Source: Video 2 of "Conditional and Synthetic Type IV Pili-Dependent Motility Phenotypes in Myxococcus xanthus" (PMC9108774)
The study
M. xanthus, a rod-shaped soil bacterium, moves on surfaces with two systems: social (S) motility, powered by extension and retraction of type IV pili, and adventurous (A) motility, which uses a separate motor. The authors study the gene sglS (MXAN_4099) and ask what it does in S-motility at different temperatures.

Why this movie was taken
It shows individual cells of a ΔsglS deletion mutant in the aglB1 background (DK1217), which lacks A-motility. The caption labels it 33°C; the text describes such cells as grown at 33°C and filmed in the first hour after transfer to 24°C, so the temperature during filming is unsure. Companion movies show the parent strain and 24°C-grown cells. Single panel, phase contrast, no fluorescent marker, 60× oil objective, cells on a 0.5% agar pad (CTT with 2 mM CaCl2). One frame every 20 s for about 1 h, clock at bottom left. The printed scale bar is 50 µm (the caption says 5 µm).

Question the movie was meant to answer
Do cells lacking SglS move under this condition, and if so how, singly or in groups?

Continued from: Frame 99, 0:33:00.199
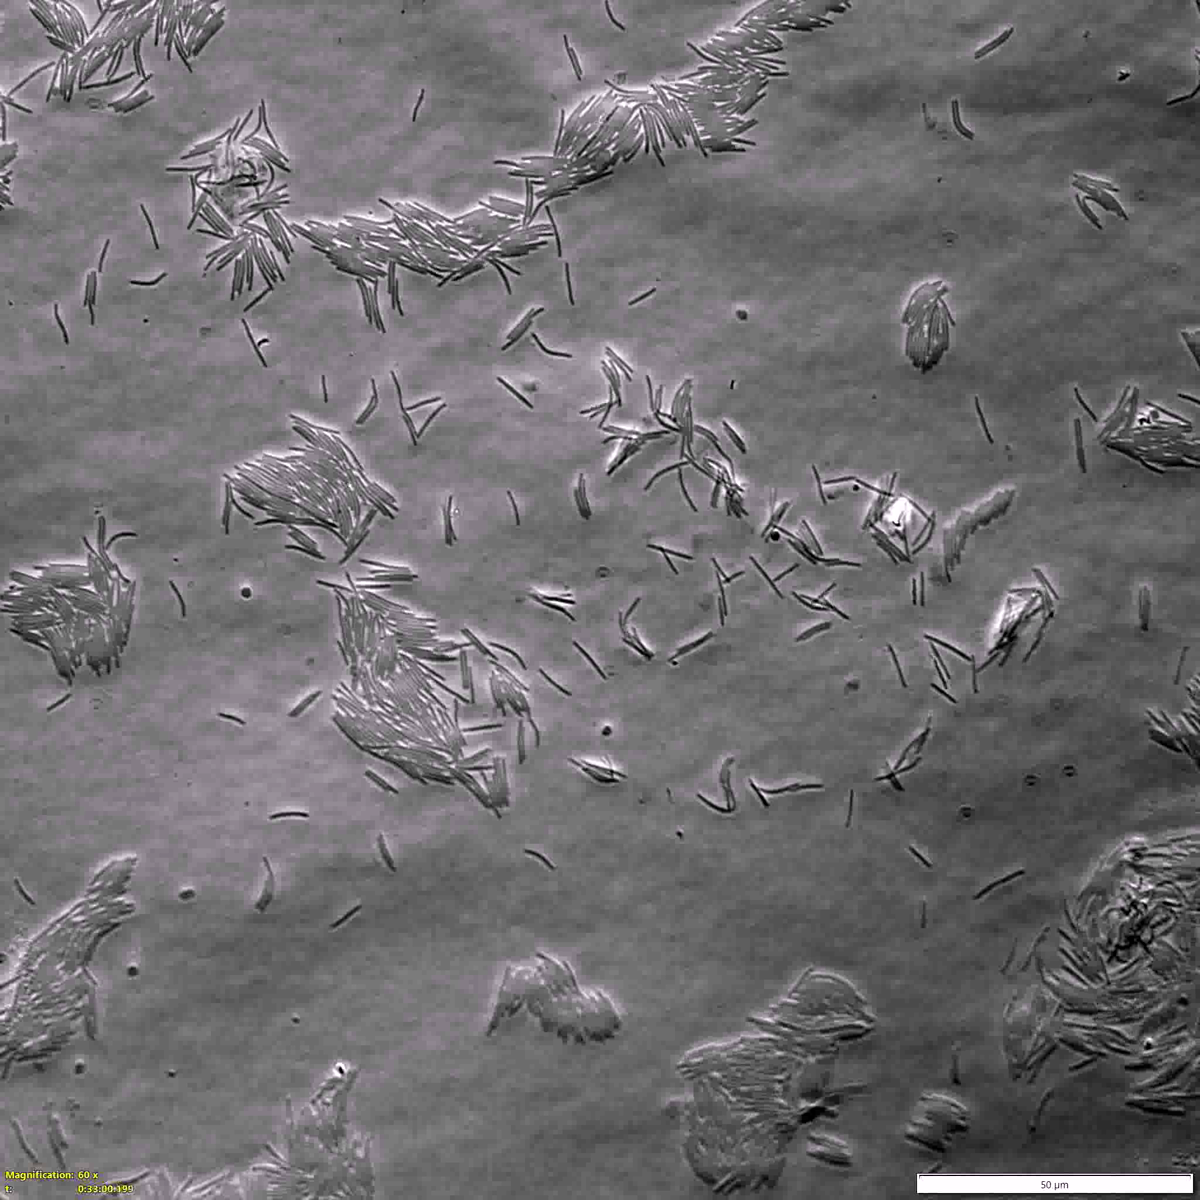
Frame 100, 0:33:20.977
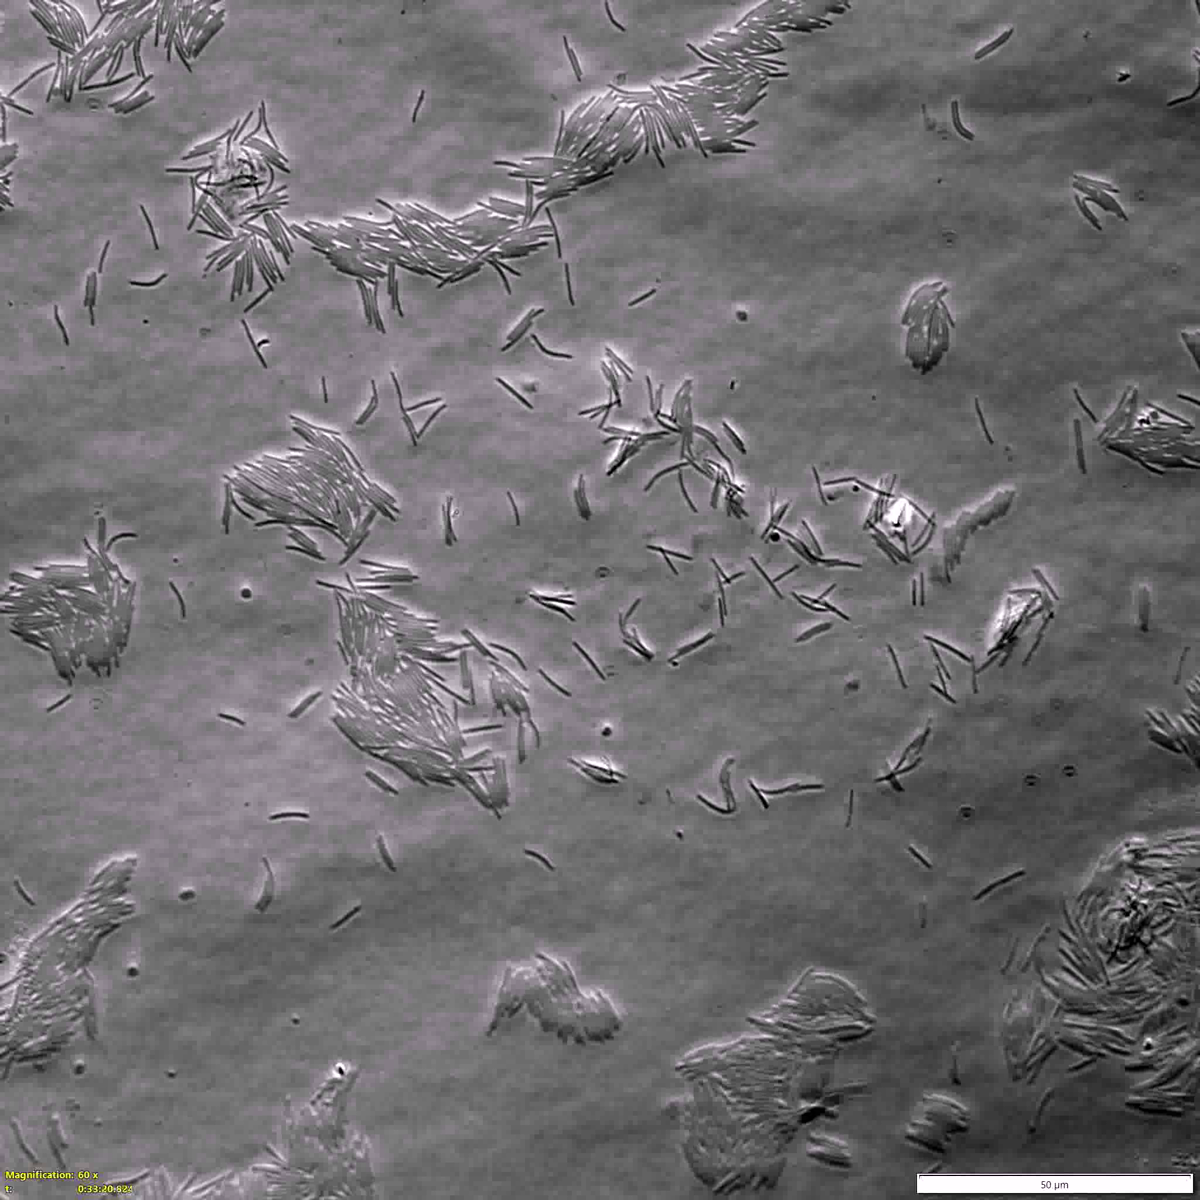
The short ΔsglS rod beside the phase-bright heap keeps sliding, covering about another micrometre along its axis in these 20 seconds until its tip reaches the third rod of the group. Its former partner stays where it was, so the two no longer lie side by side. This is the speed expected of a cell under pilus traction, and it continues in the same direction as in the previous interval, which makes an isolated nudge less likely.

Elsewhere the cells do not visibly move. Lone rods and crossed pairs keep their positions and angles, and the long band keeps the same margin, including the rods projecting from its flank. Productive traction therefore appears in one cell near others while the population stays still, isolated or packed. Capillary attraction between the tips could help close the last gap, and the stillness elsewhere does not show whether pili are missing, not retracting or not triggered.

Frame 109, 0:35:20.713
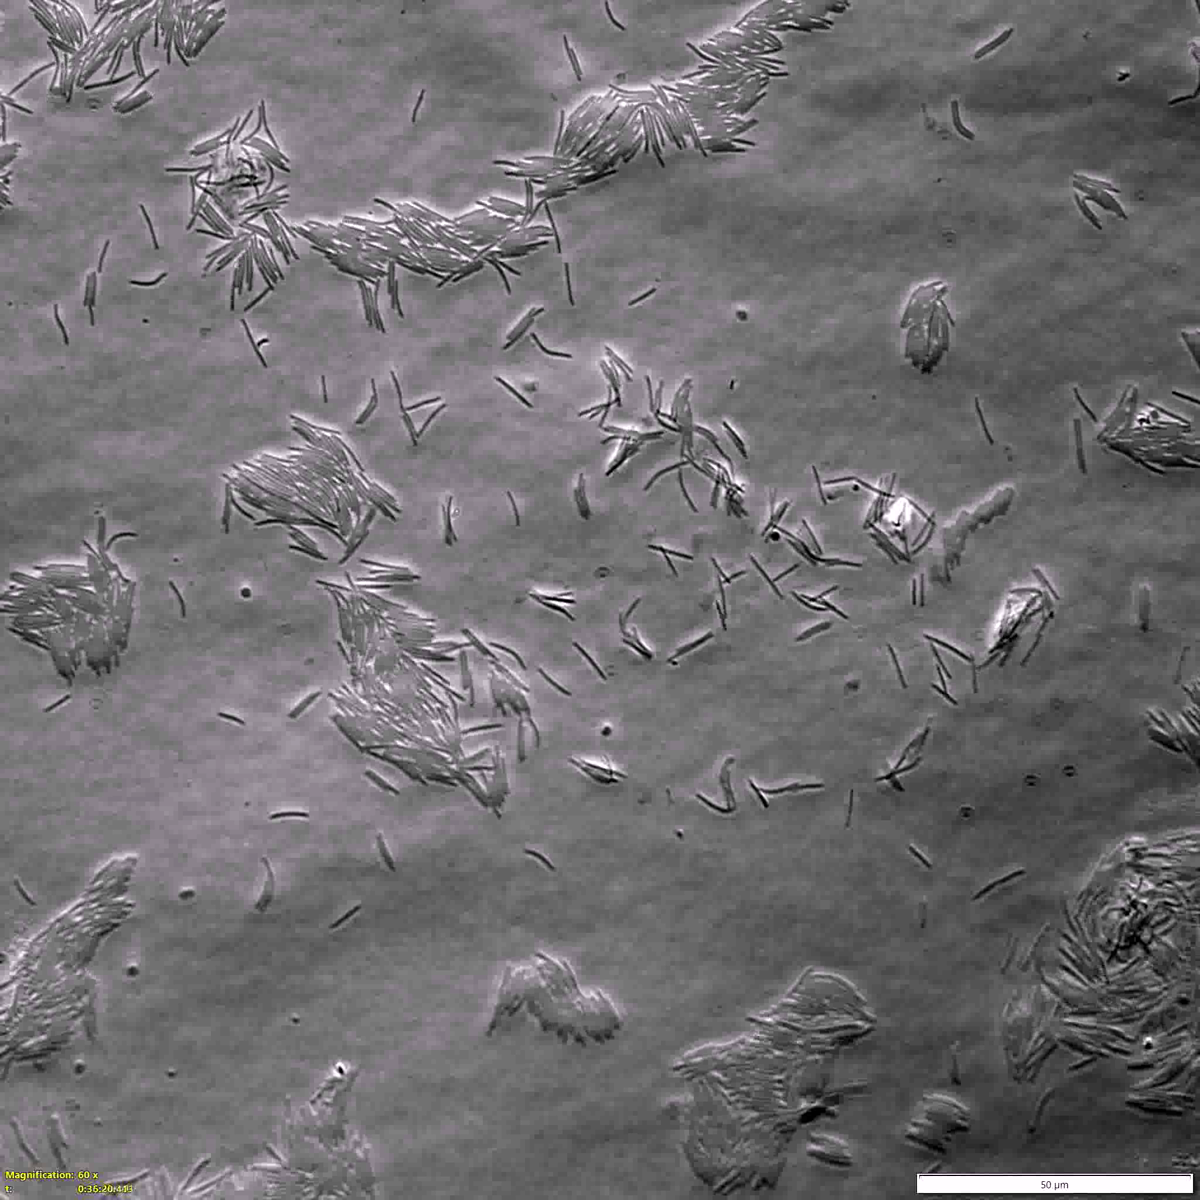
One ΔsglS cell reverses in this three-minute window (the frame's own clock reads 0:36:20). The short rod beside the phase-bright heap first slides on for another micrometre or so and overlaps the third rod, ending about 3 µm from its starting place. It rests there for over a minute, then moves back along the same axis toward its old partner, recovering about a micrometre by the end.

Going out, stopping and coming back along one line, while the partner stays still, is what pilus pulling with a switch of the active pole would look like. Capillary attraction could explain the approach but not easily the withdrawal. Elastic recoil, or a change in the film, remains possible for so small a return.

The rest of the population does not travel. Lone rods, the crossed groups and the loose central cluster keep their positions and angles, and the long band and the oval group largely keep their margins. This window is long enough for a steadily S-motile cell to cover several micrometres, so most cells lack productive pulling here. Defective pilus assembly, retraction or triggering, or slow recovery from the temperature shift, could all leave so few cells moving.

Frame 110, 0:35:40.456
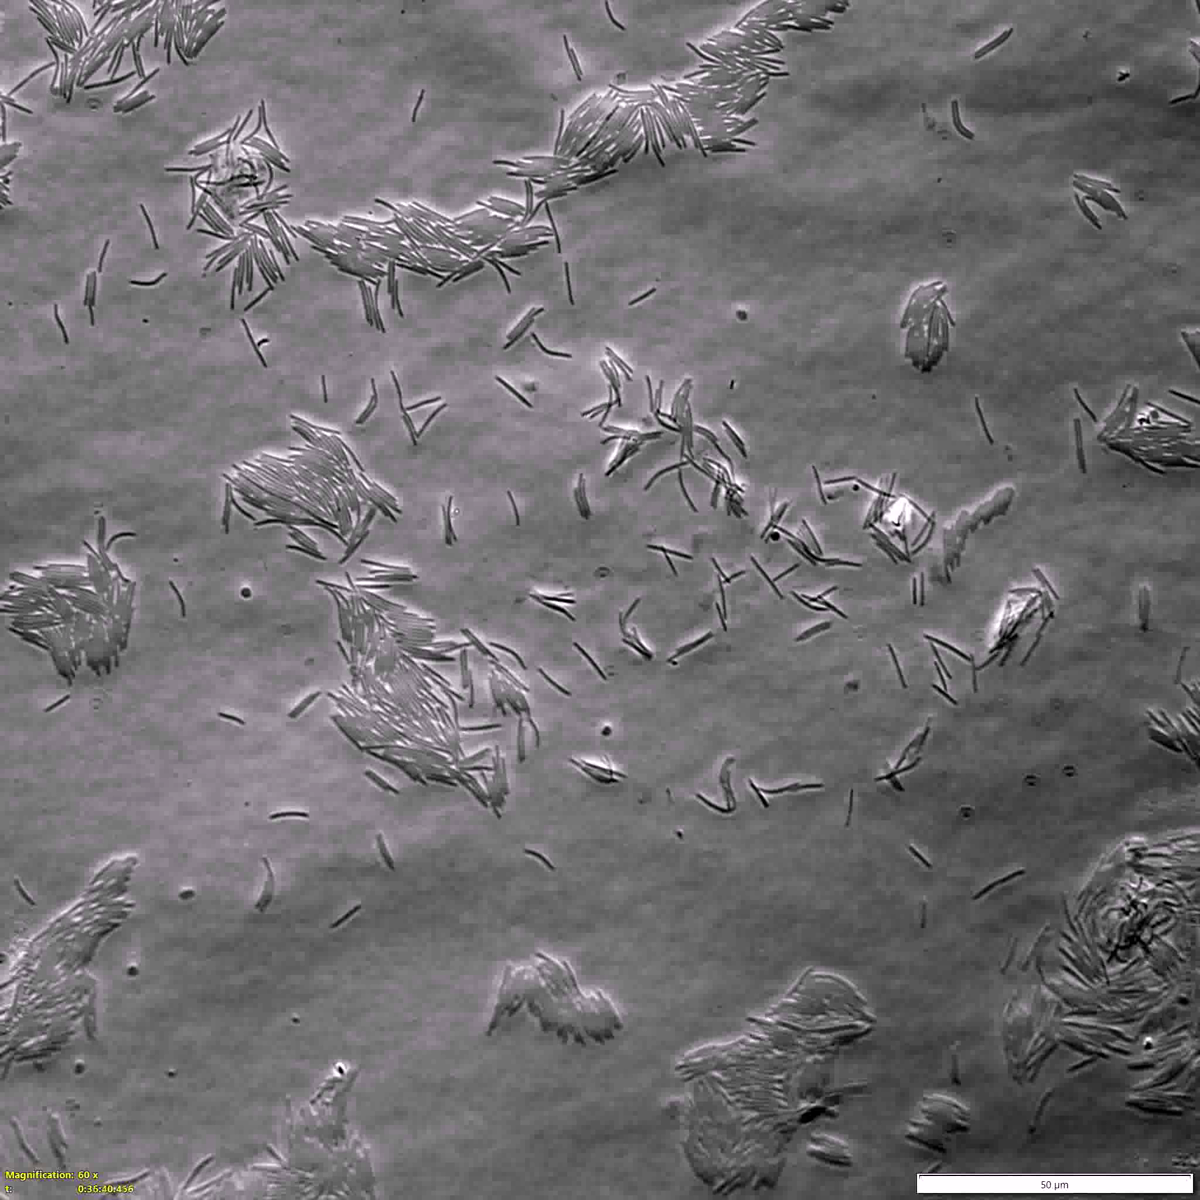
The short ΔsglS rod beside the phase-bright heap continues its return over these 20 seconds (the frame's own clock runs from about 0:36:20 to 0:36:40). It slides back by roughly half a micrometre and its tip comes off the third rod, which stays put. The reversal is therefore continuing rather than ending as a single recoil, which fits a cell pulled back toward its old partner, though capillary forces among such close rods could contribute.

Elsewhere the cells do not visibly move. Lone rods in the open, the crossed and T-shaped pairs and the loose central cluster keep their positions and angles, and cells in the oval group and the long band keep their neighbours and margins. A cell under steady pilus traction could have moved a micrometre or more in this time, so almost none is pulling productively. The interval is short enough to hide a pause or a sub-micrometre tug, and it gives no new evidence on whether the still cells lack pili, fail to retract them, are not triggered or are recovering slowly from the temperature shift.

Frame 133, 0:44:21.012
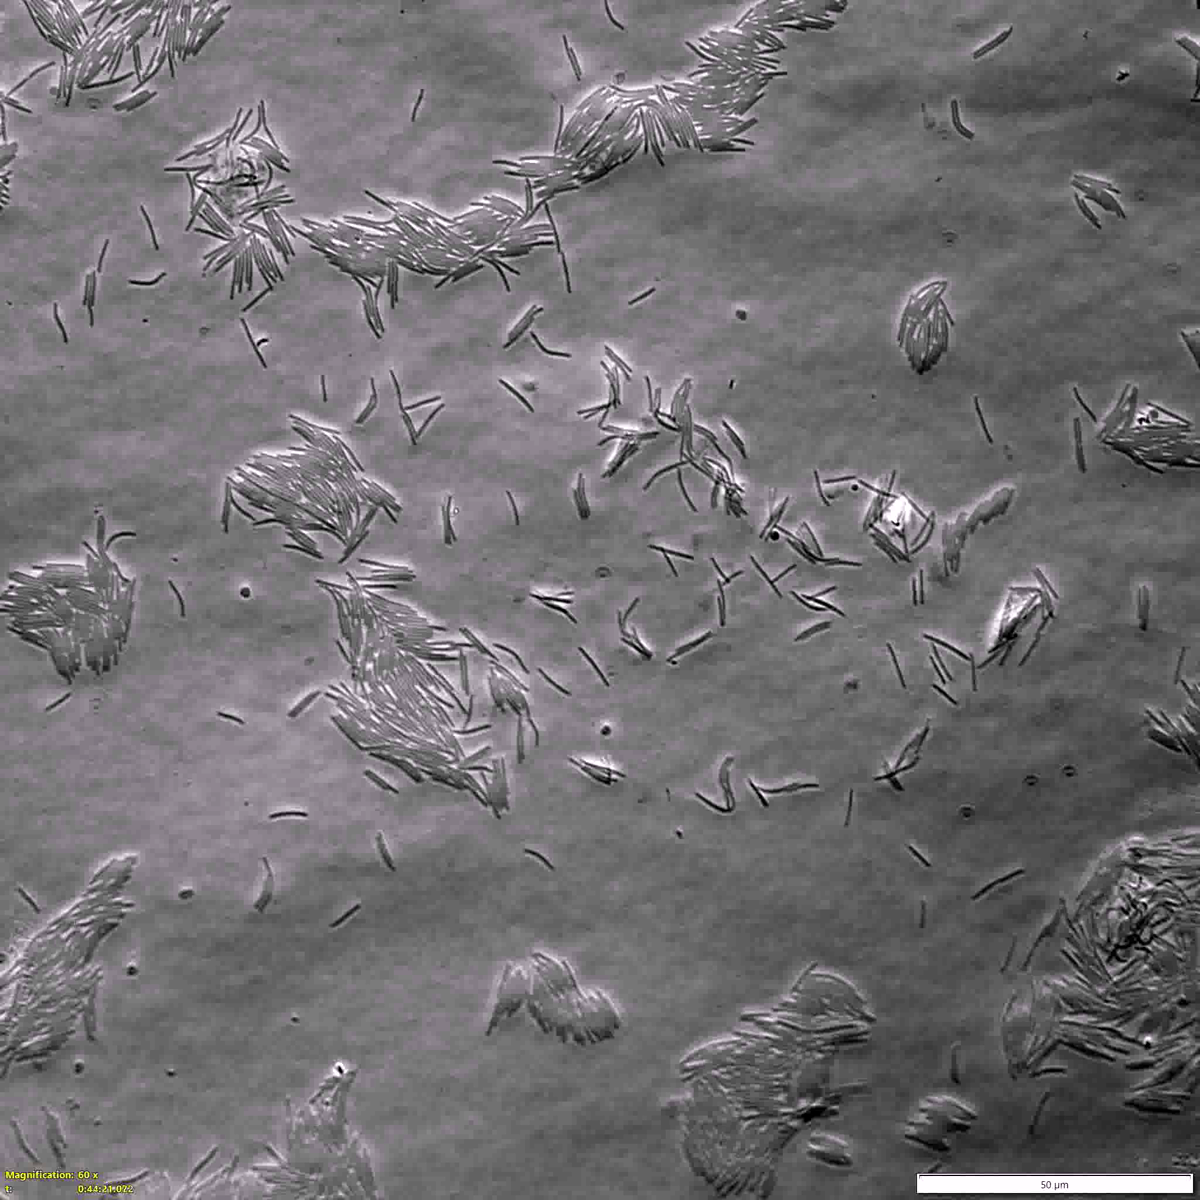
More ΔsglS cells now make short shifts, most of them along their own axis, but the population still does not travel over nearly eight minutes. The short rod beside the phase-bright heap completes its return and lies against its old partner again, closing a round trip of about 3 µm each way. A lone rod just below the middle of the long band moves about 2 µm lengthwise toward the band, mostly in the second half of the interval, and ends nearly end to end with a rod projecting from it.

Groups change too. In the oval group, which had kept its shape until now, a rod slides about 3 µm along the flank and the blunt end narrows to a point. Several cells at the margins of the long band and other rafts change how far they project.

Nearby rods stay put, so common drift is not the cause. Pilus pulling fits the out-and-back slide best, and would also fit the shift toward the band, although capillary forces drawing a loose rod to a raft could do the latter, and growth may add to the smaller changes. Pulling therefore seems weak and intermittent rather than wholly absent, while productive S-motility is still lacking, alone or in groups.

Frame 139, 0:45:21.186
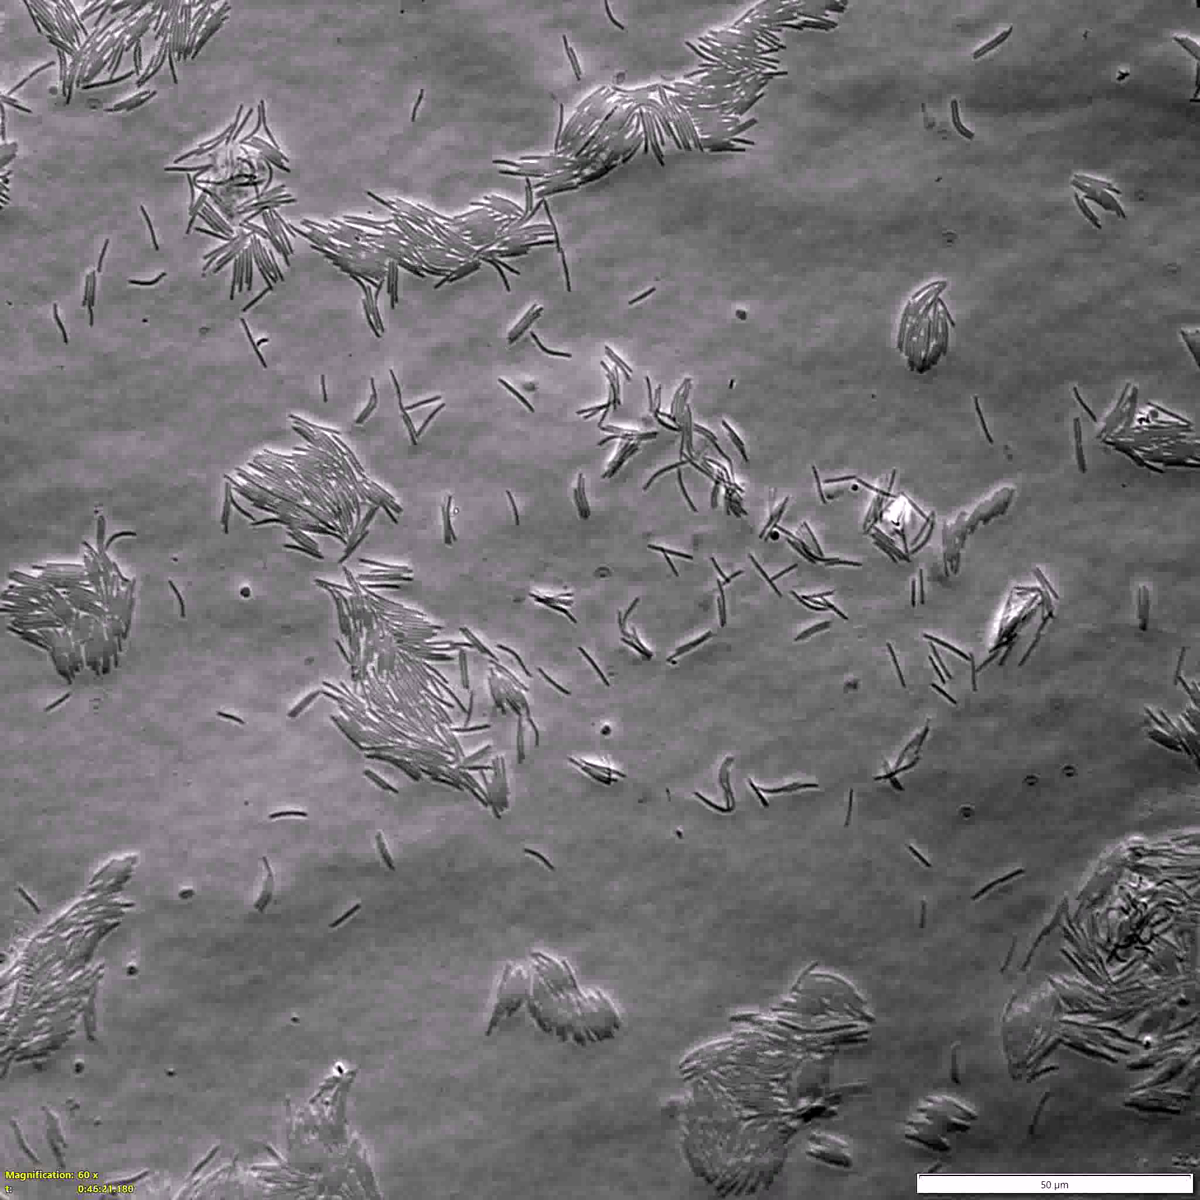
Most ΔsglS cells stay put over this interval of two minutes (the frame's own clock reads 0:46:21), but single rods keep sliding where cells touch. In a small stack beside the loose raft at the field's edge, one rod slides about 2 µm lengthwise out of the stack. At the tip of the lower of the two end-to-end rafts, rods push slightly further into the gap.

The lone rod that had slid toward the long band stays nearly end to end with the projecting rod, without pulling in further or backing away. The crossed groups keep their angles, and the oval group and heaped rafts keep their general outlines. The halt of that rod suggests that its earlier slide was either a brief, unproductive pull or passive displacement that ended as it settled.

A rod sliding out of a stack while its partners stay still fits weak pulling between touching cells better than growth, which would lengthen all of them; release from surface tension remains possible. Even so, no cell has yet left its neighbours, and the interval does not show whether pili in the still cells are missing, not retracting or not triggered.

